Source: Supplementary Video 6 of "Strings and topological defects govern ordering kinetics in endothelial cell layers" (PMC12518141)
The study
The authors apply a constant fluid shear flow to a confluent layer of primary human aortic endothelial cells (HAOECs) in a flow channel, image several millimetres of the layer for up to 64 h, and compare cell orientation over time with a physical model.

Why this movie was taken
It maps cell movement along the sheared axis (x, the horizontal component u_x). The cells are unlabelled and were imaged by phase contrast (10x air objective, stitched fields, one image every 20 min). Colour is tracked velocity, not a fluorescent marker: red is positive u_x, blue is negative, grey is near zero; scale -15 to +15 µm/h. Left: large field, scale bar 1 mm. Right: enlargement of the dashed box, with the cell texture visible under the colour, scale bar 100 µm. The printed clock runs from 0 to 64 h. Shear stress was about 15-20 dyn/cm²; the exact value and the flow direction are not stated for this movie (in Video 1 flow runs left to right).

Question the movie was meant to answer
How do the cells move along the flow axis, in which direction and how fast, across the layer and over time?

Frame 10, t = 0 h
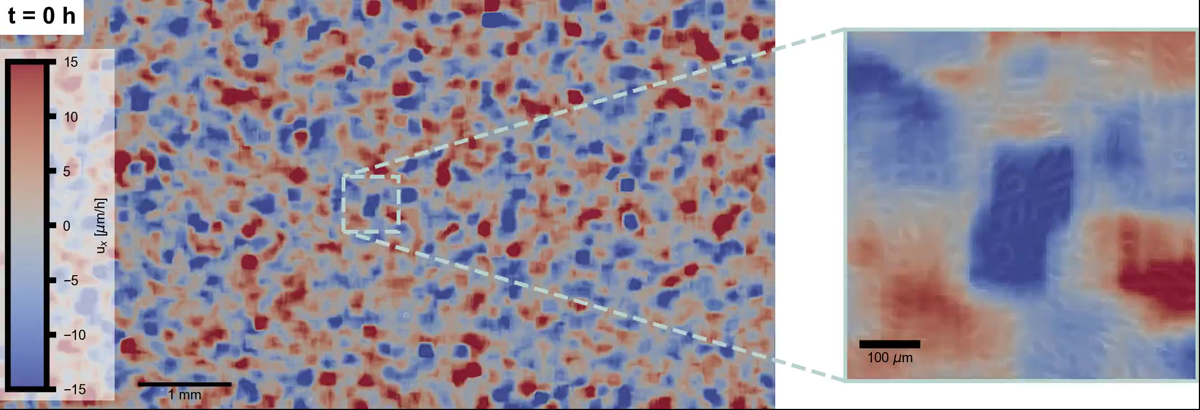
Human aortic endothelial cells form the single-cell lining that separates blood from the artery wall. Each cell crawls with actin-driven protrusions and adhesions to the substrate, while VE-cadherin junctions tie it to its neighbours, so a confluent layer moves by cells pushing, pulling and sliding past one another without opening gaps. In other work, these cells sense shear through a junctional complex of PECAM-1, VE-cadherin, VEGF receptors and Plexin D1 (PMC11294477), besides ion channels and the glycocalyx, then remodel actin and usually elongate along the flow over many hours. The title card says these are the cells of Video 1, so the shear is 20 dyn/cm² and positive x is downstream. The question is whether that signal also biases migration, and for how long.

At 0 h the layer is motile, and small groups ahead of the layer's average lie interspersed with groups behind it, across millimetres. The map probably shows velocity after the layer's mean has been removed: its average stays within 1 µm/h of zero, while cell texture in patches that read zero creeps downstream over the first hours. A positive patch is therefore faster downstream than average; a negative patch lags or moves upstream, and a common drift would be invisible here. In the enlargement, one block roughly 130 by 240 µm reads negative at or beyond 15 µm/h, although its stepped, grid-aligned edges could mean mistracking, while a group beside it reads just as fast the other way. Velocity differences are thus shared over only a few cell widths, as expected if junctions couple neighbours.

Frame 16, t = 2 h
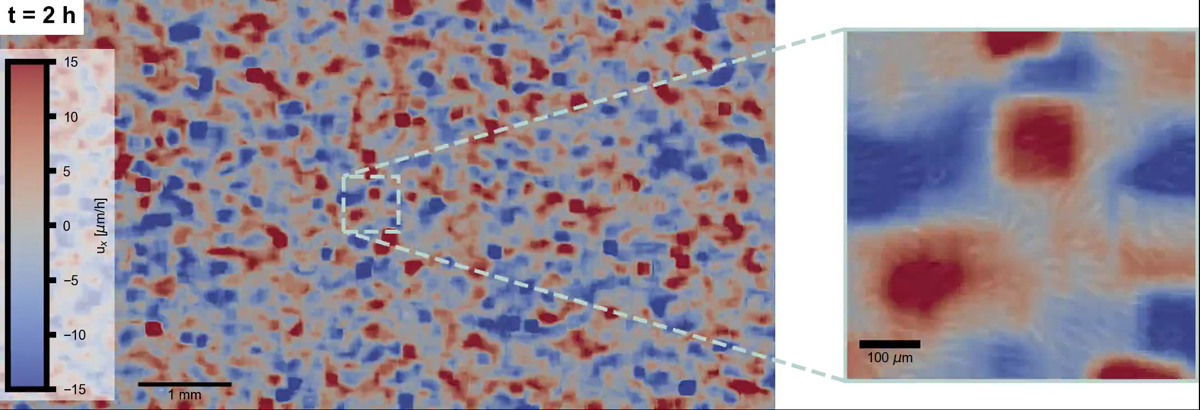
The monolayer already drifts downstream in its first two hours, while groups ahead of and behind that drift remain intermixed across millimetres. Cell texture in patches that read zero moves downstream at about 4-5 µm/h, and companion tracking of the same cells (Video 7) finds about 70% moving that way. Shear may be biasing migration from the start, though no static control is available. Even 15 µm/h carries a cell only about 5 µm between images, so patches that appear or fade are mostly the same cells changing velocity, not new cells arriving.

In the enlargement, some coordination outlasts single images. The lower-left cells stay ahead of the layer throughout, with fluctuating speed, while a lagging group at the left edge and a leading one above centre strengthen over roughly the last hour. Junctional coupling and persistent front-rear polarity probably sustain such groups, though the velocity map cannot show either.

The fast central block at 0 h is gone by the next image, too quickly for cells to repolarise, so it was probably a tracking error rather than a dozen cells migrating together.

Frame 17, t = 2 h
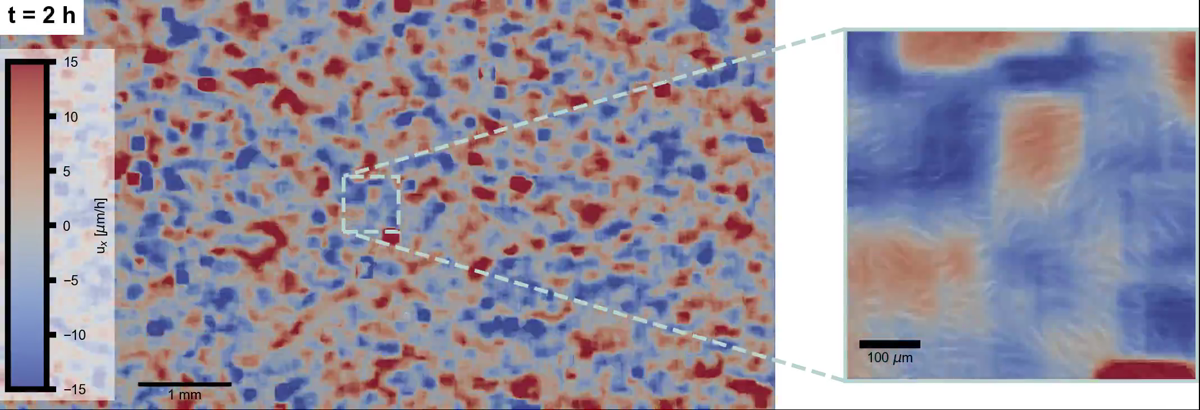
The monolayer keeps a modest downstream drift, which companion tracking of the same cells (Video 7) puts at about 3 µm/h near 2 h, while groups ahead of and behind it remain mixed across millimetres. Local crawling differences still exceed the shared drift.

In the enlargement, cells change speed more readily than their place ahead of or behind the layer. The two leading groups, above centre and at lower left, ease from at least 15 µm/h to roughly 5-8 µm/h above the mean, and the group at upper left goes on lagging. Between them, cells near the mean fall slightly behind it. The interval is one 20 min image. The slowing then amounts to only a few micrometres less displacement, well under a cell length. Uneven protrusion and adhesion release, or resistance from neighbours, could cause it, but so could tracking noise, especially in the square upper patch.

The strengthening above centre was therefore a brief fluctuation, not a sustained acceleration.

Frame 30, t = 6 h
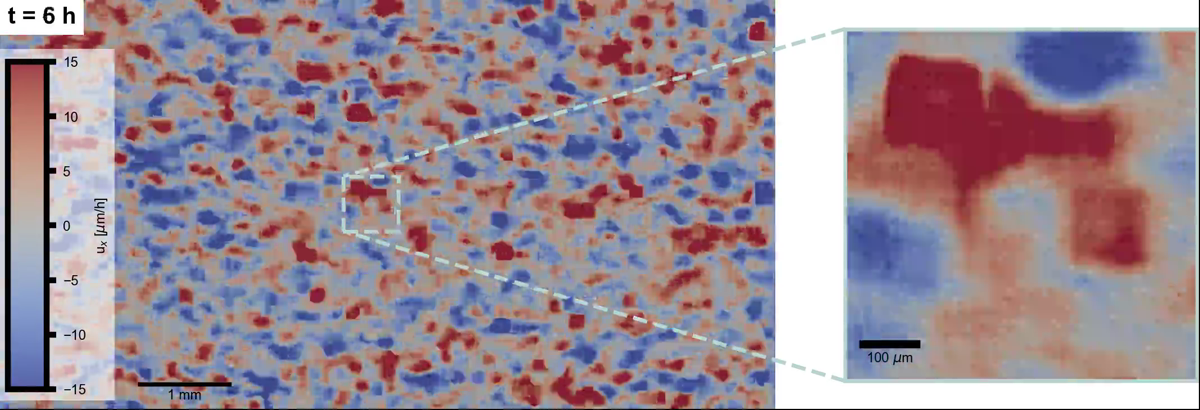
The monolayer elongates its patches of shared motion along the flow axis while it drifts downstream. Velocity stays correlated about 1.3 times farther along x than across it at 2 h and about 1.5 times farther by 5 h, a gradual change that precedes the blurred image at 6 h. In companion maps of the same cells (Video 2), the share lying within 30° of the flow rises from about 73% to 82% over these hours. Cells turning toward the flow, and pulling on neighbours along their length, could together lengthen the patches. Companion tracking (Video 7) finds 70-76% of cells moving downstream, so groups reading negative are partly slow followers.

In the enlargement, groups swap between leading and lagging. The upper-left group lags until about 4 h, then leads by 5 h. The lower-left group loses its lead by about 3 h, regains it weakly near 4 h, and lags now. My remark that cells change speed more readily than relative heading therefore holds only within an hour or so. States lasting a few hours probably reflect cells repolarising as neighbours push and pull.

The large fast group above centre arises in under an hour from mostly slow, mixed motion; cell texture is blurred here, so its speed may be exaggerated.

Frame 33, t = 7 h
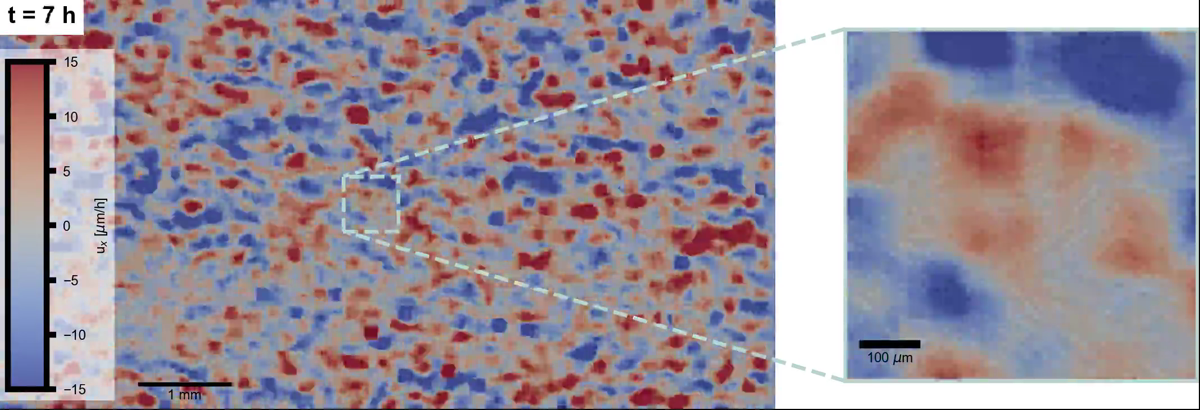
The layer's downstream drift strengthens as coordination along the flow axis reaches well beyond a few cells. Companion tracking of the same cells (Video 7) finds about 82% moving downstream near 7 h, up from about 70% at 5 h, with a median near 6 µm/h. Patches remain about one and a half times longer along x than across it, and one leading group toward the far side of the layer persists as a streak approaching 1 mm long. Cells lying nearer the flow axis may transmit pull along their length, but cells pushing and pulling along their line of motion would also lengthen u_x patches. In other work, large-vessel endothelial cells tend to migrate with the flow, whereas confluent microvascular cells move against it (PMC13731646).

In the enlargement, the group at the top stays behind the layer by 15 µm/h or more for the hour, and a second lagging group strengthens beside it. The leading group below fades gradually, so neighbours slide past one another, probably by remodelling junctions. The left part of that leading group vanished within one image, so it was probably mistracked.

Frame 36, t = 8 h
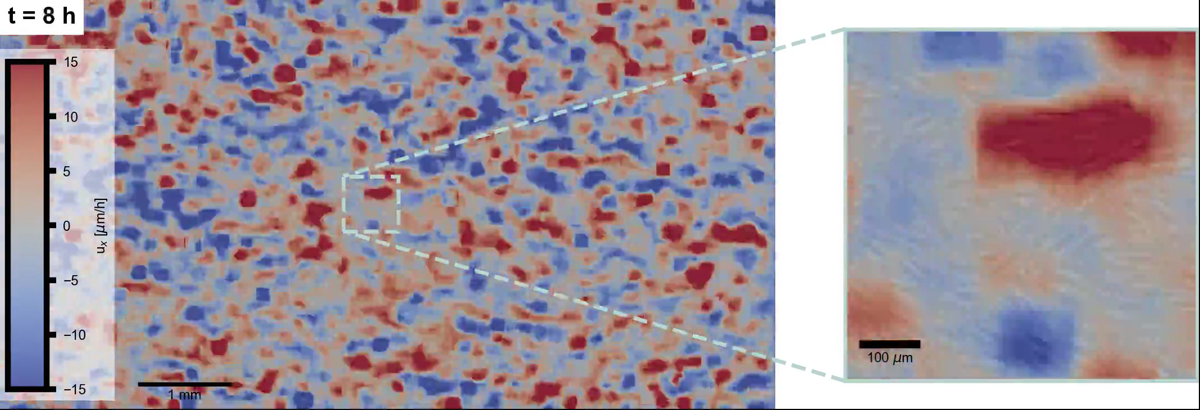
The monolayer drifts downstream at about 6 µm/h, with some 85% of its cells moving that way in companion tracking (Video 7), and a few faster cells can draw in their neighbours within an hour. In the enlargement, the leading group I described as fading instead accelerates past 15 µm/h above the mean in one image, then its fast zone extends downstream until it is roughly 300 µm long. That front advances about 180 µm in 40 min, whereas cells would crawl only about 15 µm, drift included. So the motion spreads by recruiting cells, several of which were already ahead of the layer, probably through tension across junctions. Cells at the rear and below slow meanwhile, so the group is not simply growing; its square trailing edge is probably tracking.

The lagging groups above fade in turn, one within an image and the other about 40 min later. Across the layer, patches stay about one and a half times longer along x than across it, so axial coordination is sustained. The long leading streak at the far side breaks up and partly re-forms.

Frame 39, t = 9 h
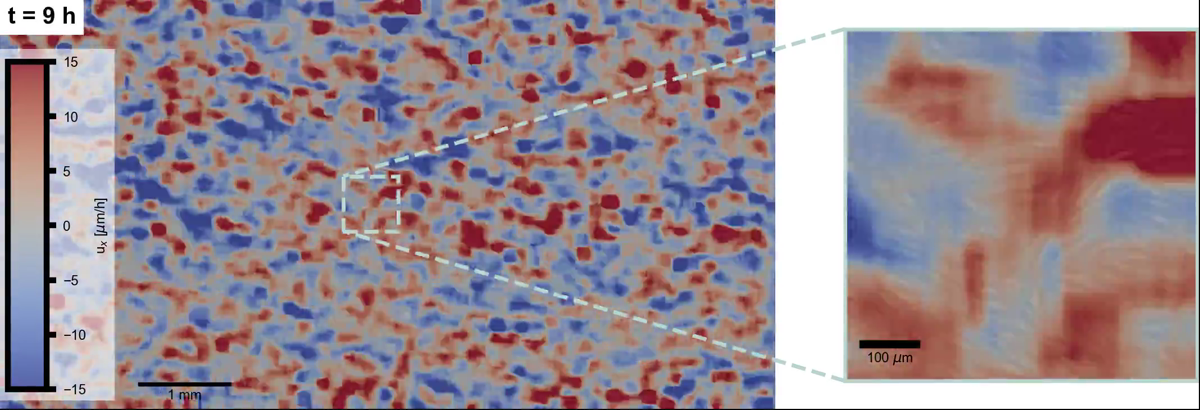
The monolayer's downstream drift is near its strongest, with 84-87% of cells moving that way at 9-10 h in companion tracking (Video 7), and fast motion continues to pass from cell to cell. In the enlargement, the leading group's fast zone shifts downstream until it runs out of view. Its rear boundary moves about 160 µm in an hour, while the cells it leaves slow to weak or mixed motion relative to the layer. Crawling at about 20 µm/h, drift included, covers an eighth of that; the scale saturates there, but texture does not show cells moving that far. This supports recruitment at the front with release behind, probably through junctional tension and local repolarisation. The zone weakens midway and then re-accelerates, so the handover is uneven.

Just below, cells fall behind the layer, most as the fast zone weakens and then less so, and neighbours again slide past each other. The lower-left group speeds up past 15 µm/h for about 40 min, then slows but stays ahead. The square lagging block near the bottom vanished within one image and was probably mistracked.

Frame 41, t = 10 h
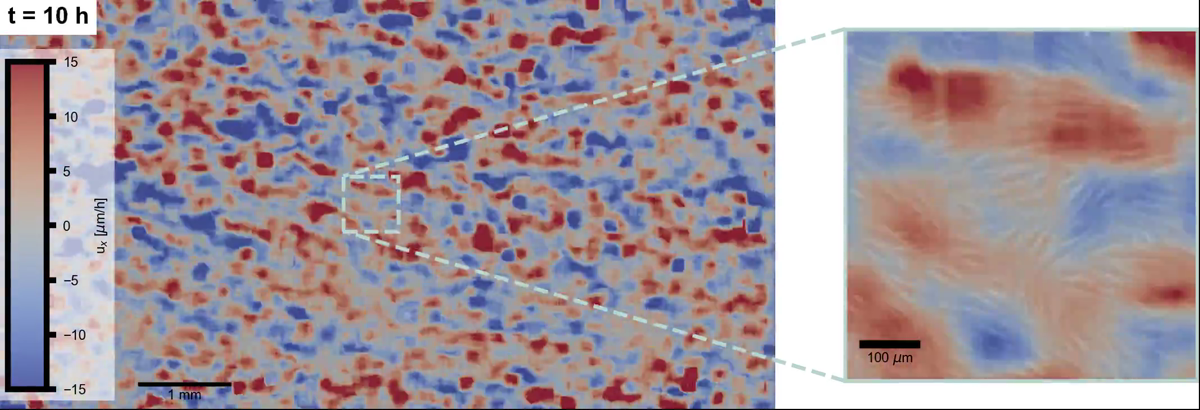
The monolayer still drifts downstream at about 6 µm/h with most of its cells now near the flow axis, but the forward handover of fast motion I described at 9 h has stalled. In the enlargement, the leading group drops from past 15 µm/h to roughly 10 µm/h above the mean within one image. Its fastest part then lies farther back, while cells toward upper left reach 15 µm/h and ease slightly. Weaker leading motion now links the two groups into a band nearly 500 µm long, perhaps through tension across junctions, although independent groups could also merge this way. So abrupt a drop suggests that tracking exaggerated the earlier fast zone and its advance.

Just below, the lagging group falls further behind as the leading one slows, then partly recovers, so neighbours still slide past one another.

Cell texture runs diagonally in this lagging group but nearer the flow axis in the band above. In companion maps of the same cells (Video 2), about 80% lie within 30° of the flow, so shear has probably already oriented most of the layer, leaving diagonal pockets. Velocity patches across the layer have stayed stretched along x since about 5 h, consistent with aligned cells passing force along their length.

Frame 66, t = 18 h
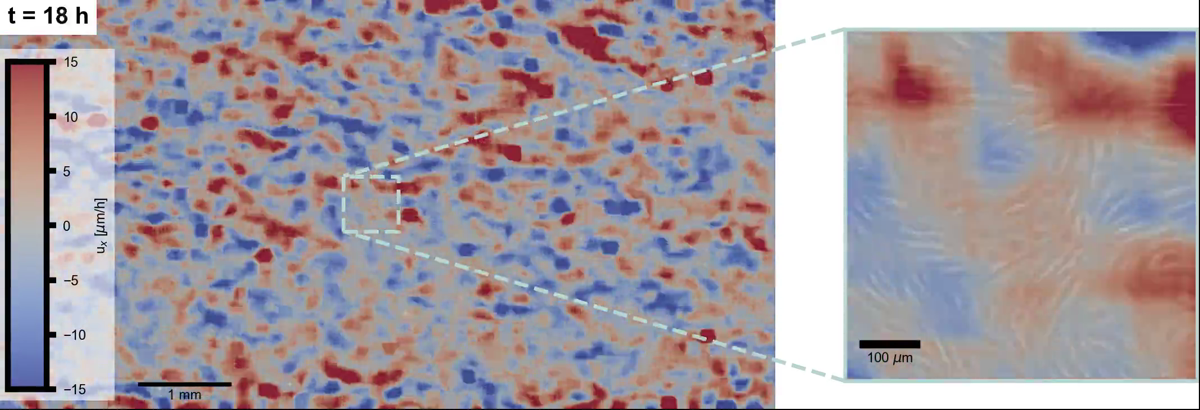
The monolayer calms, loses much of its downstream drift and begins to lose its alignment. The share of cells moving downstream falls from about 85% at 10-12 h to 62% at 18 h in companion tracking of the same cells (Video 7), and the median drift from about 6 to under 2 µm/h. From about 16 h fewer groups here reach 15 µm/h from the mean, so neighbours also differ less in speed. Maturing junctions and adhesions, crowding or adaptation to shear could all restrain crawling.

In the enlargement, leading motion recurs in the upper band from 10 to 16 h, nearly vanishes at 17 h, then returns past 15 µm/h in places at 18 h. Cells just below often lag but come closer to the mean by 18 h. Local differences can thus be lost and regained, so the stall I noted at 10 h did not end this band's motion.

Most cells in the enlargement lie near the flow axis until about 14 h, but by 18 h the central ones stand steeply across it, with other orientations around them. Alignment under constant shear is therefore reversible. Velocity patches remain stretched along x at 16-18 h, so patch shape alone cannot report cell alignment.

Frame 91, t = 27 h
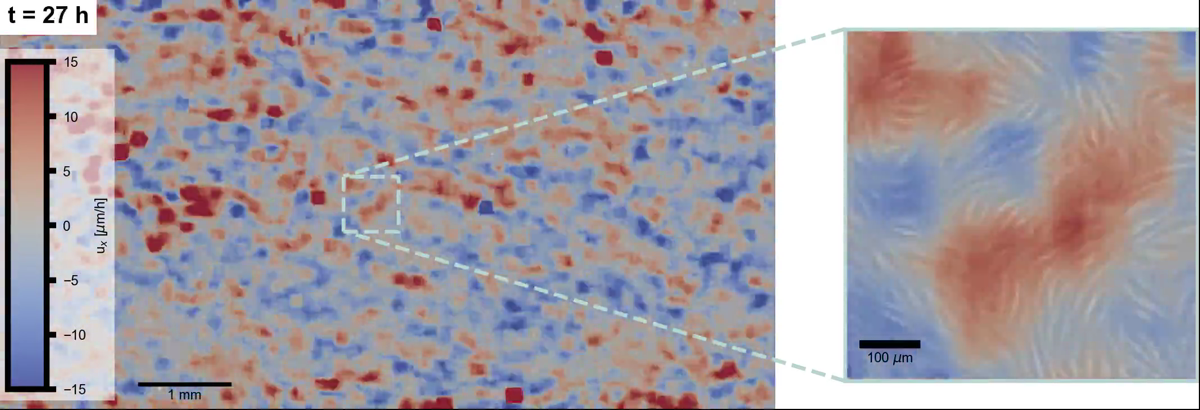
The monolayer keeps calming and loses its shared drift: companion tracking of the same cells (Video 7) finds under half moving downstream by 26-27 h, with a median near zero. The average departure from the mean here falls from about 5 to 4.4 µm/h and fast groups thin out further, though one fast leading cluster toward the upstream side persists from 23 to 27 h. The cells that still move now hold local streams for hours.

In the enlargement, motion is mostly weak until about 23 h. By 24 h a downstream stream at roughly 10 µm/h crosses the centre obliquely, and it grows from about 300 to 500 µm by 27 h. Slower or upstream-moving cells separate it from another downstream group at upper left throughout. The stream first gains cells at its trailing end, then shifts about 100 µm downstream in under 3 h, several times what crawling allows, so cells are again recruited and released.

The axial alignment of 10 h is now largely gone in the enlargement: neighbours share local orientations, partly along the stream, but these point in many directions. Contractile, locally aligned cells could drive such lanes without a shear-chosen heading. The hard-edged fast block at 21 h was probably mistracked.

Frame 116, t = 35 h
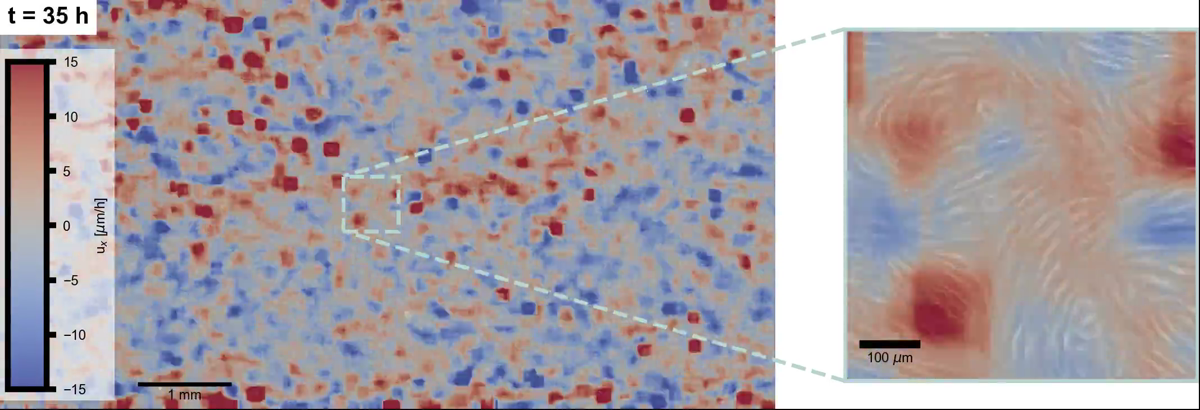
The monolayer has no common heading in these hours, and its cells are at their least aligned as the central stream loses coordination. Companion tracking of the same cells (Video 7) finds close to half moving downstream throughout, and companion orientation maps (Video 2) put about 65% within 30° of the flow at 28-30 h, against about 80% at 10 h. In the enlargement, the stream splits into two groups by 28 h. Both weaken by 31 h, and by 34-35 h most central cells drift at only a few µm/h. The cells probably lose shared polarity and traction, while junctions hold the layer closed. The upper-left group outlasts the stream, staying positive through 35 h at varying speed. Slower cells below it persist to 34 h, then merge into the background, so this contrasting pair lasted for hours.

The two square fast zones at 32 h are probably mistracked. One surrounds a pale, round body, perhaps a rounded cell or debris, and both are gone by 34 h.

At 35 h cells follow their neighbours around curved local domains, some steep to the flow axis. Loss of drift and loss of alignment thus coincide, which fits cells steering along their long axes but does not show which comes first.

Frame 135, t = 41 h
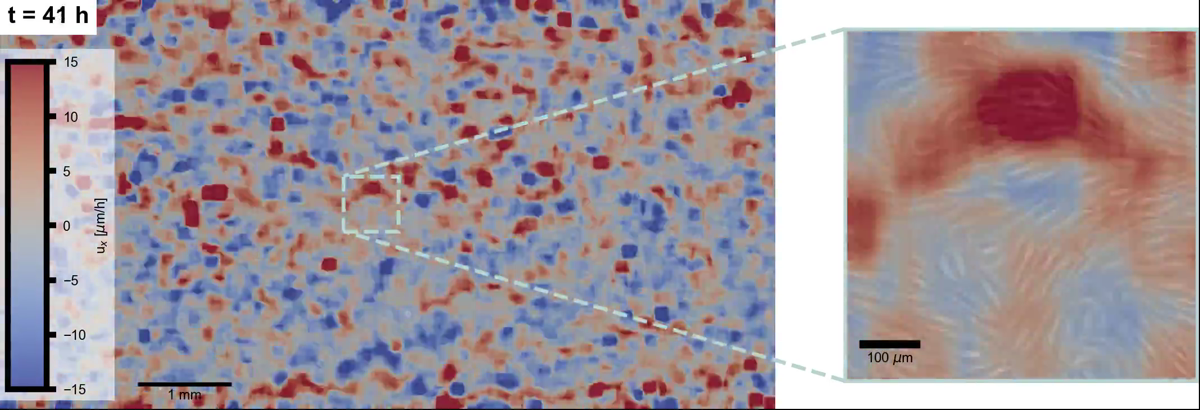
The monolayer begins to realign, and its downstream drift returns. Cells in the enlargement lie nearer the flow axis from about 38 h, and companion tracking of the same cells (Video 7) finds the share moving downstream rising from about half at 35-37 h to 63-69% at 38-41 h. Fast groups again dot the layer, at least as densely as at 35 h. Much of this apparent revival is brief: the average 20 min speed difference rises by about a tenth, but the difference kept over 3 h hardly changes, so short fluctuations and tracking blocks inflate the fast end.

In the enlargement, neighbours again organise into lanes. Upper cells form a leading band by 38 h, while cells just below lag weakly, fall further behind through 39-40 h, then ease. The band is interrupted at 39 h by a square lagging block, probably mistracked, and re-forms by 40 h. At 41 h its core exceeds 15 µm/h; the hard edge suggests exaggeration, but the flanking arch of moderate drift supports real motion. The lower-left cells lose their lead between 40 and 41 h.

Cells in the band lie along or oblique to the flow axis, whereas slower cells below are often steeper. Motion may thus follow local cell orientation, with junctions sharing the pull.

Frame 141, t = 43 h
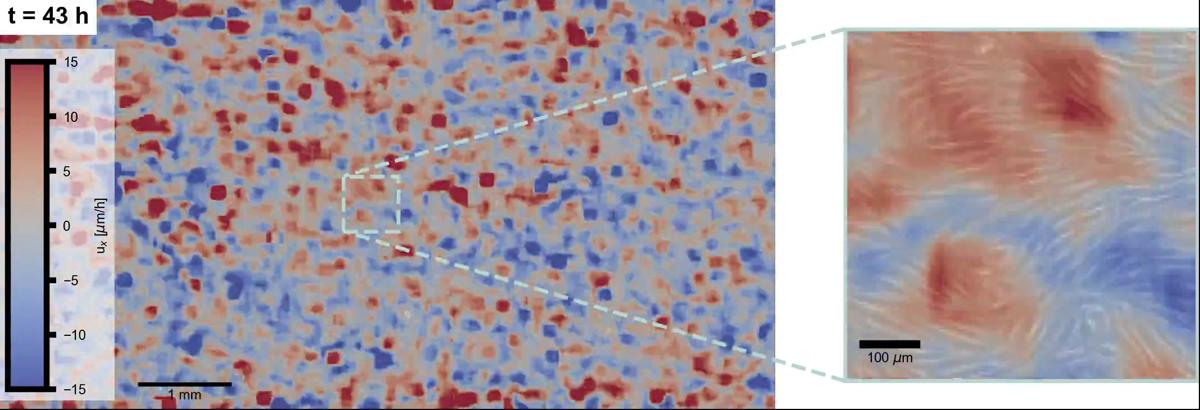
The monolayer keeps its renewed downstream drift, and local lanes rebuild within it soon after losing coordination. In the enlargement, the upper band's fast core lasts into 42 h, then gives way within one image to weak motion, partly behind the mean. Leading drift returns in the next image and, after narrowing once, covers a region about 500 µm wide by 43 h, mostly 5-10 µm/h above the mean. The core's hard-edged collapse suggests it was largely mistracked at 41 h; the moderate drift that returns is better evidence of real crawling.

Cells just below mostly lag, joining into an uneven lane by 43 h. Beyond them, lower-left cells that lagged weakly at 41 h pull ahead during 42 h and stay there. Three neighbouring zones thus alternate between leading and lagging over a few hundred micrometres. Junctions probably share polarity and pull within each zone, while cells at the borders slide past one another. About two-thirds of cells move downstream in companion tracking (Video 7), so a weakly lagging lane may simply move downstream more slowly. Cell-generated forces could set these differences on top of a shared drift that shear may supply.

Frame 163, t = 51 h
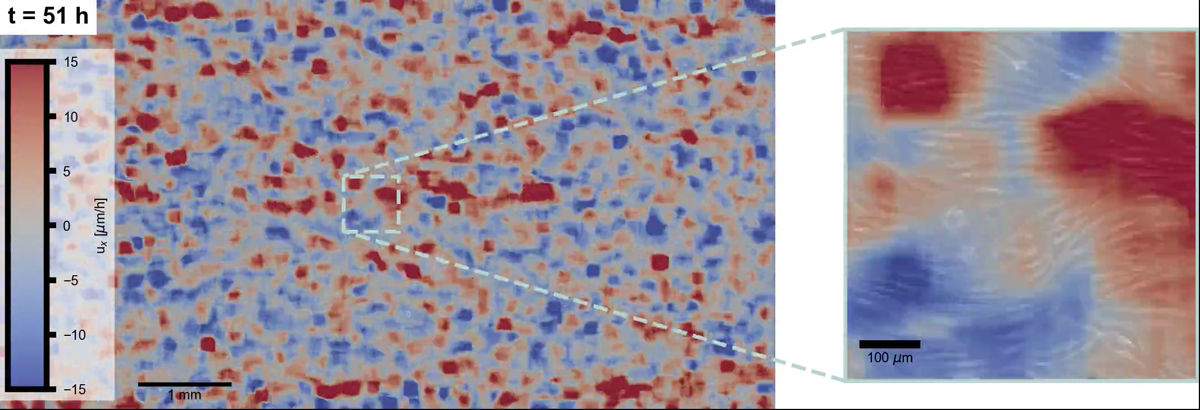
The monolayer turns further toward the flow axis and drifts downstream more strongly while its local lanes rearrange. In companion data from the same cells (Videos 2 and 7), those within 30° of the flow rise to about 88% and those moving downstream from about 67% to 81% by 51 h. The alternating zones I described at 43 h dissolve by 45-46 h, when most cells in the enlargement lead the layer. By 48 h the lower-left cells fall behind and stay there through 51 h, so contrasting lanes return.

Above them, the sharp-edged fast blocks that shift or vanish between 45 and 49 h are probably mistracked. The broad, tapered zone at 51 h could be more genuine: it joins a broken leading row nearly 2 mm long beyond the enlargement, where fast patches had recurred since 46 h. Junctional pull may link these cells, but many now lie close to the flow axis, and such parallel texture is hard to track along its length.

Alignment and downstream drift thus recover together. Shear guidance could produce both, or aligned cells might convert a weak downstream bias into net motion more effectively; the movie cannot separate these.

